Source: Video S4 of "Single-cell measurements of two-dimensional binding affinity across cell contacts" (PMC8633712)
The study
The authors develop a way to measure the two-dimensional binding affinity between a receptor on a single cell and a fluorescent ligand anchored to a glass-supported lipid bilayer (SLB), which stands in for a second cell. The model pair is rat CD2 (rCD2, in the bilayer) and the rat CD48 mutant T92A (on the cell).

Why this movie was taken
It belongs to the part of the study using separate bilayers of set ligand density, before any imidazole is used to lower that density. Human Jurkat T cells expressing rCD48 T92A are added to a bilayer carrying mobile, polyhistidine-anchored rCD2. The grey signal is rCD2, labelled with Alexa Fluor 647 and imaged by total internal reflection fluorescence at the bilayer; brighter means more rCD2. The cells themselves carry no stated label. Four cells are shown, apparently one in each panel of a 2 × 2 layout. Frames are 3 min apart (9 frames). Scale bar 8 µm, the same for all panels. The rCD2 density for this movie is not stated.

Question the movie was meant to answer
How do the rCD2 signal and the area of cell-bilayer contact behave over time after cells meet the bilayer?

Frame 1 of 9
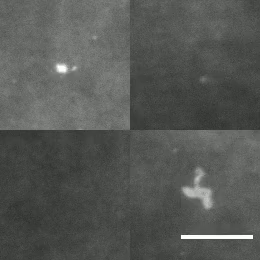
The system is a model cell-cell contact. A living Jurkat cell presents rCD48 T92A, and the supported bilayer replaces its partner cell, presenting rCD2 that diffuses laterally on its polyhistidine anchor. When the membranes come close enough for the proteins to span the gap, rCD2 drifting beneath the cell binds rCD48 and is held there while more diffuses in. The contact therefore becomes richer in rCD2 than the surrounding bilayer. At equilibrium, the balance of bound and free rCD2, together with the rCD48 available on the cell, reports the two-dimensional affinity. The movie asks how long contact area and accumulated rCD2 take to settle.

The four cells are at different stages. One has gathered rCD2 into an intense spot about 1 µm wide with a small satellite, and another shows only a faint spot. A third has no detectable accumulation over an even layer of free rCD2; its cell may not have landed, or may not yet have bound, since the cells are unlabelled. The fourth already holds a branched contact roughly 4–5 µm long. Its narrow, joined arms suggest that adhesion began at membrane ridges or protrusions, which probably touch first, rather than across the whole underside of the cell.

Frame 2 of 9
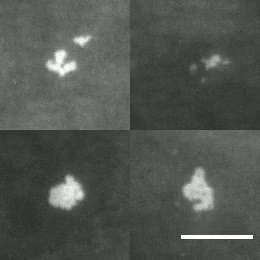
All four cells are now binding rCD2, and their contacts spread by widening existing attachments and adding new ones. The cell with no earlier accumulation went furthest, building a nearly continuous contact about 4 µm across within 3 min. The branched contact gained area mainly by filling the gaps between its arms, with little increase in overall length and one notch still open. This supports the idea that the first-touching ridges seed adhesion: each rCD2–rCD48 bond probably holds the membranes at a spacing that favours binding next to it, so the contact zips sideways.

The cell with the intense spot now has a three-lobed contact plus a separate patch, so its membrane probably touches down at several points. The fourth cell still has only small, dim patches. A mobile bilayer protein typically diffuses a few micrometres in seconds, so membrane approach and cell spreading, rather than rCD2 supply, probably set this pace.

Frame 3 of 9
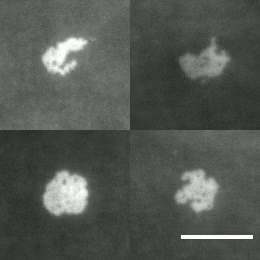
All four contacts are still growing, and scattered attachments are merging into single adhesion zones. The slowest cell now makes the biggest jump, its dim patches becoming a crescent nearly 6 µm wide with a thin spike at one edge, probably a microvillus or membrane ridge bound along its length. The cell with the separate patch has joined it to the main contact, leaving an open bay. The compact contact has rounded to about 5 µm. The formerly branched one has put out new lobes and partly filled its old notch, though another indentation has appeared, so its edge is remodelling as well as advancing.

rCD2 stays bright as these contacts enlarge, so supply keeps pace with spreading. Small rCD2-poor spots inside them are probably places where the membrane stands off, perhaps over trapped bulky glycoproteins. The crescent is dimmer than the compact contact despite a similar surrounding bilayer signal; if the panels share one display scale, that cell probably offers less accessible rCD48.

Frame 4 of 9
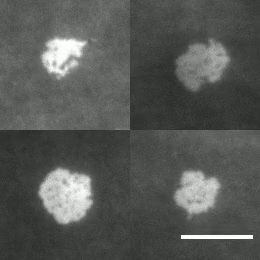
Two cells are still spreading outward and supply about three-quarters of the new contact area, while the other two mainly fill in. The crescent cell changes most: its membrane advances on both sides of the arc and around the former spike, giving a lobed, nearly round contact about 6 µm across, with area up by about 60%. This fits the spike being a bound ridge later engulfed by the spreading contact. Its rCD2 does not thin out as the area grows; the part already bound stays as bright as before. Its stock of rCD48 is therefore probably not yet limiting, even though its level is low.

The compact contact widens from about 5 to 6 µm and stays bright. One rCD2-poor spot inside it persists in nearly the same place, so such gaps can outlast 3 min, unlike brief membrane flicker. The other two contacts keep nearly the same span while closing their bay and side notch, though a slit and a notch remain. Filling in concave edges probably costs little, since bound membrane lies on both sides to guide the zippering.

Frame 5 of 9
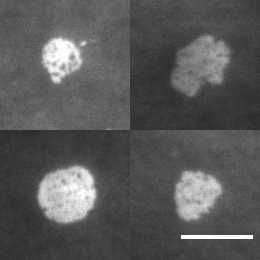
Contact growth is slowing and becoming uneven, and one cell shows the first clear local detachment. The intensely bright contact has pulled in its pointed corner, leaving a small rCD2 spot, probably a membrane tether or retraction fibre still bound at a point. The faint tail beyond it was already there when the corner was attached, so the tether probably follows an older outlying protrusion. rCD2 no longer accumulates where the membrane withdrew, as expected if its bonds are reversible and freed rCD2 diffuses away. The same cell has closed its slit and pushed out a small lobe on another side, so its area changes little. Two rCD2-poor holes lie along the line of the closed slit, perhaps material trapped as it sealed; holes near the opposite margin were present 3 min earlier.

The compact contact keeps spreading, adding about 20% in area to become a smooth disc about 6.5 µm across, and its long-lived gap persists. The formerly branched cell fills its notches and advances over the site of a tiny spike, again fitting protrusions as seeds for spreading. The former crescent still extends, to about 7.5 µm along its long axis, and stays clefted and dim. Its rCD2 falls by only about as much as the bilayer signal, so there is no sign that spreading has diluted its rCD48.

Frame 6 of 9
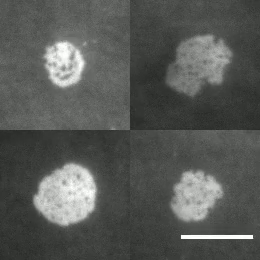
The cells are now mostly remodelling their contacts, with modest further growth. The contact that lost its corner grows by less than a tenth, but its centre shifts by about 0.7 µm: it gives up rCD2 along one flank and gains it on the opposite side, where the small lobe has widened into a smooth rim. Its older internal gaps stay where they were, so the contact is turning over at its edges and is not sliding as a whole. An arc-shaped rCD2-poor gap lies just inside the new rim, so the new edge probably sealed down ahead of membrane that still stands off. The tether spot left behind has dimmed, as expected if its remaining bonds are breaking and the freed rCD2 is diffusing away.

The compact contact adds a small lobe and reaches about 7 µm, growing by about a tenth in area, so it has slowed without reaching a plateau. Two of its gaps stay in place, again favouring long-lived obstacles. The former crescent advances about 0.5 µm on one side, where the freshly bound margin is dimmer than the older contact, yet its deep cleft stays open. The formerly branched cell pushes out a lobe while fresh notches appear elsewhere along its margin, so local attachment and detachment now run side by side.

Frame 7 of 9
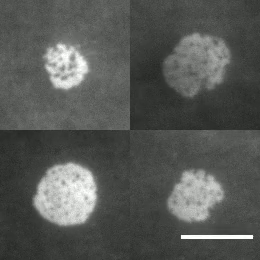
The cells are now mainly smoothing their contact edges, and outward growth is small. The former crescent changes most: its membrane binds across the shoulder and upper notch and advances into the deep cleft from both sides, leaving only a narrow slit. Its overall span barely increases, so the cleft was a slow-closing gap and not a lasting barrier. rCD2 in the part already bound dims by about 6%, somewhat more than the bilayer around it. Spreading limited rCD48 over more membrane could do this, but the same area had brightened slightly in the previous 3 min while the contact also grew, so the support for dilution is weak.

The compact contact fills the dip beside its small lobe but stays about 7 µm across, with the same two gaps in place, so it may be nearing its plateau. The formerly branched cell fills in one flank, while an indentation on the opposite side sharpens as membrane advances next to it. The cell that lost its corner keeps shifting its contact the same way, by about 0.3 µm, its trailing edge turning ragged. Its old tether spot has almost vanished, fitting final bond release, and its arc-shaped gap has broken into smaller holes, probably as membrane binds between them.

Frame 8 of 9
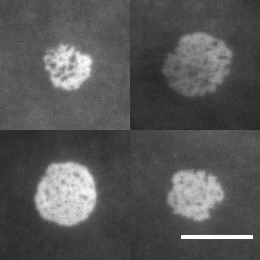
The cells are close to a balance between attachment and detachment: total contact area rises by only 2–3% while edges keep being exchanged. The former crescent has sealed its narrow slit, so its cleft is gone and that margin is round. Its opposite shoulder has become more indented, and its rCD2 remains the dimmest of the four. The compact contact stays near 7 µm, adding a shoulder on one side while its small lobe flattens, and its main gaps persist. This strengthens the case for a plateau. It now matches or exceeds the once-brightest contact in rCD2 signal.

The formerly branched cell binds a new lobe and fills much of its sharp indentation, but gives up membrane at other edges. The once-brightest contact, which lost its corner, is becoming polarised. It pushes a lobe about 0.5 µm forward, where rCD2 is densest and nearly unbroken, while its trailing half dims by far more than the bilayer and its gaps look broader. The cell is probably moving by making new bonds ahead while older ones release behind, perhaps driven by actin, which is not labelled here.

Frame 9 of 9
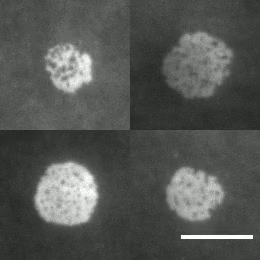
The cells end with contacts that are still growing slowly: total area rises by about 5%, and edges that bind outnumber edges that release. Over this interval the once-brightest contact tests last note's idea of crawling, and weakens it: its rCD2-dense front did not advance, and notches opened on both flanks, while a neighbouring edge moved out about 0.3 µm and the rear drew in slightly. This looks more like local edge fluctuation than sustained migration. Its rear gaps stay in place, so the membrane there remains poorly apposed.

The compact contact gains only a thin margin, staying near 7 µm, and some internal gaps fade while its two main ones persist. The formerly branched cell smooths one side by filling indentations and withdrawing a corner, but keeps its opposite notches. The dimmest contact changes little in span but adds the most area, binding membrane across its indented shoulder.

Over 24 min, area rose quickly and then slowed, without a clear stop in every cell, while rCD2 stayed enriched. Around 30 min is usually needed for such contacts to reach steady state (PMC8896763). Continued edge exchange fits reversible bonds. The lasting differences in brightness probably reflect how much accessible rCD48 each cell has. The late contacts, nearest to constant area and signal, are the better ones for measuring affinity.

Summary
Each Jurkat cell presents rCD48 T92A to a bilayer carrying mobile rCD2. Where the membranes come close enough, rCD48 binds and holds rCD2, while more diffuses in from outside. The bonds are reversible, so enrichment reflects a balance of binding and release over the area the cell keeps close. Times count from the first frame, not from landing.

At 0 min one cell had a branched contact, two had only small spots and one had no visible contact. By 6 min all four had substantial rCD2-rich contacts, built by widening and merging separate attachments. From 6 to 12 min two cells kept spreading outward and all four filled bays and clefts. One detached locally by 12 min, leaving a tether-like spot that had almost vanished by 18 min. From 18 to 24 min the cells exchanged attachments at their edges with a small net gain, and contacts ended about 5–8 µm across. Membrane approach and spreading probably set the pace, since rCD2 stayed enriched in newly added areas.

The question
The movie answers this largely, except for the final plateau. Contact area clearly rises quickly and then slows: the compact contact is absent in frame 1, about 10 µm² in frame 2, 20 in frame 3, 33 in frame 5, and 39–40 in frames 7 to 9. Cells differ in timing. Total area of all four still rose 2–3% and then about 5% in the last two intervals, mostly in the dimmest contact, so a plateau is convincing only for the compact one. Other work gives about 30 min to steady state (PMC8896763).

rCD2 density settles much sooner than area. In the compact contact the signal above the bilayer changes by under 5% from frame 2 to frame 9 while its area quadruples, so total bound rCD2 grows with area. The surrounding bilayer dims by about a fifth to a quarter in all four panels, probably by bleaching, although loss of rCD2 from the bilayer would look the same. The dimmest contact falls between frames 5 and 9 by about as much as its bilayer. Only the contact that was brightest early falls by clearly more, as its gaps multiply. Display clipping in that contact, an unknown signal offset and unknown landing times prevent a firm claim of equilibrium.

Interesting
1. Small rCD2-poor gaps persist, one in the compact contact staying within about 0.3 µm of its place from frame 3 to frame 9 (18 min). Trapped bulky glycoproteins such as CD45, or membrane folds, could hold the cell off. I am confident of the persistence but not the cause. Labelling the membrane and CD45, with interference reflection to measure the gap, would test this.

2. Contact size does not follow rCD2 enrichment. The most enriched contact (the compact one) and the dimmest both end near 40 µm², on bilayer of nearly equal brightness, and the compact one shows no dilution as it spreads. Their difference probably lies in accessible rCD48 per cell. Confidence is moderate for the comparison and low for the cause, with four cells. Measuring rCD48 per cell against background-corrected rCD2 would test it.

3. The contact that lost its corner shifts its centre by about 1.4 µm between frames 5 and 9, gaining rCD2 on one side and losing it on the other, while gaps in its interior move only about 0.2 µm. This could be actin-driven edge turnover without sustained migration. I am sure of the shift and unsure of the mechanism. Contacts can form even when actin is disrupted (PMC8896763), so imaging F-actin and adding latrunculin to established contacts would test it.

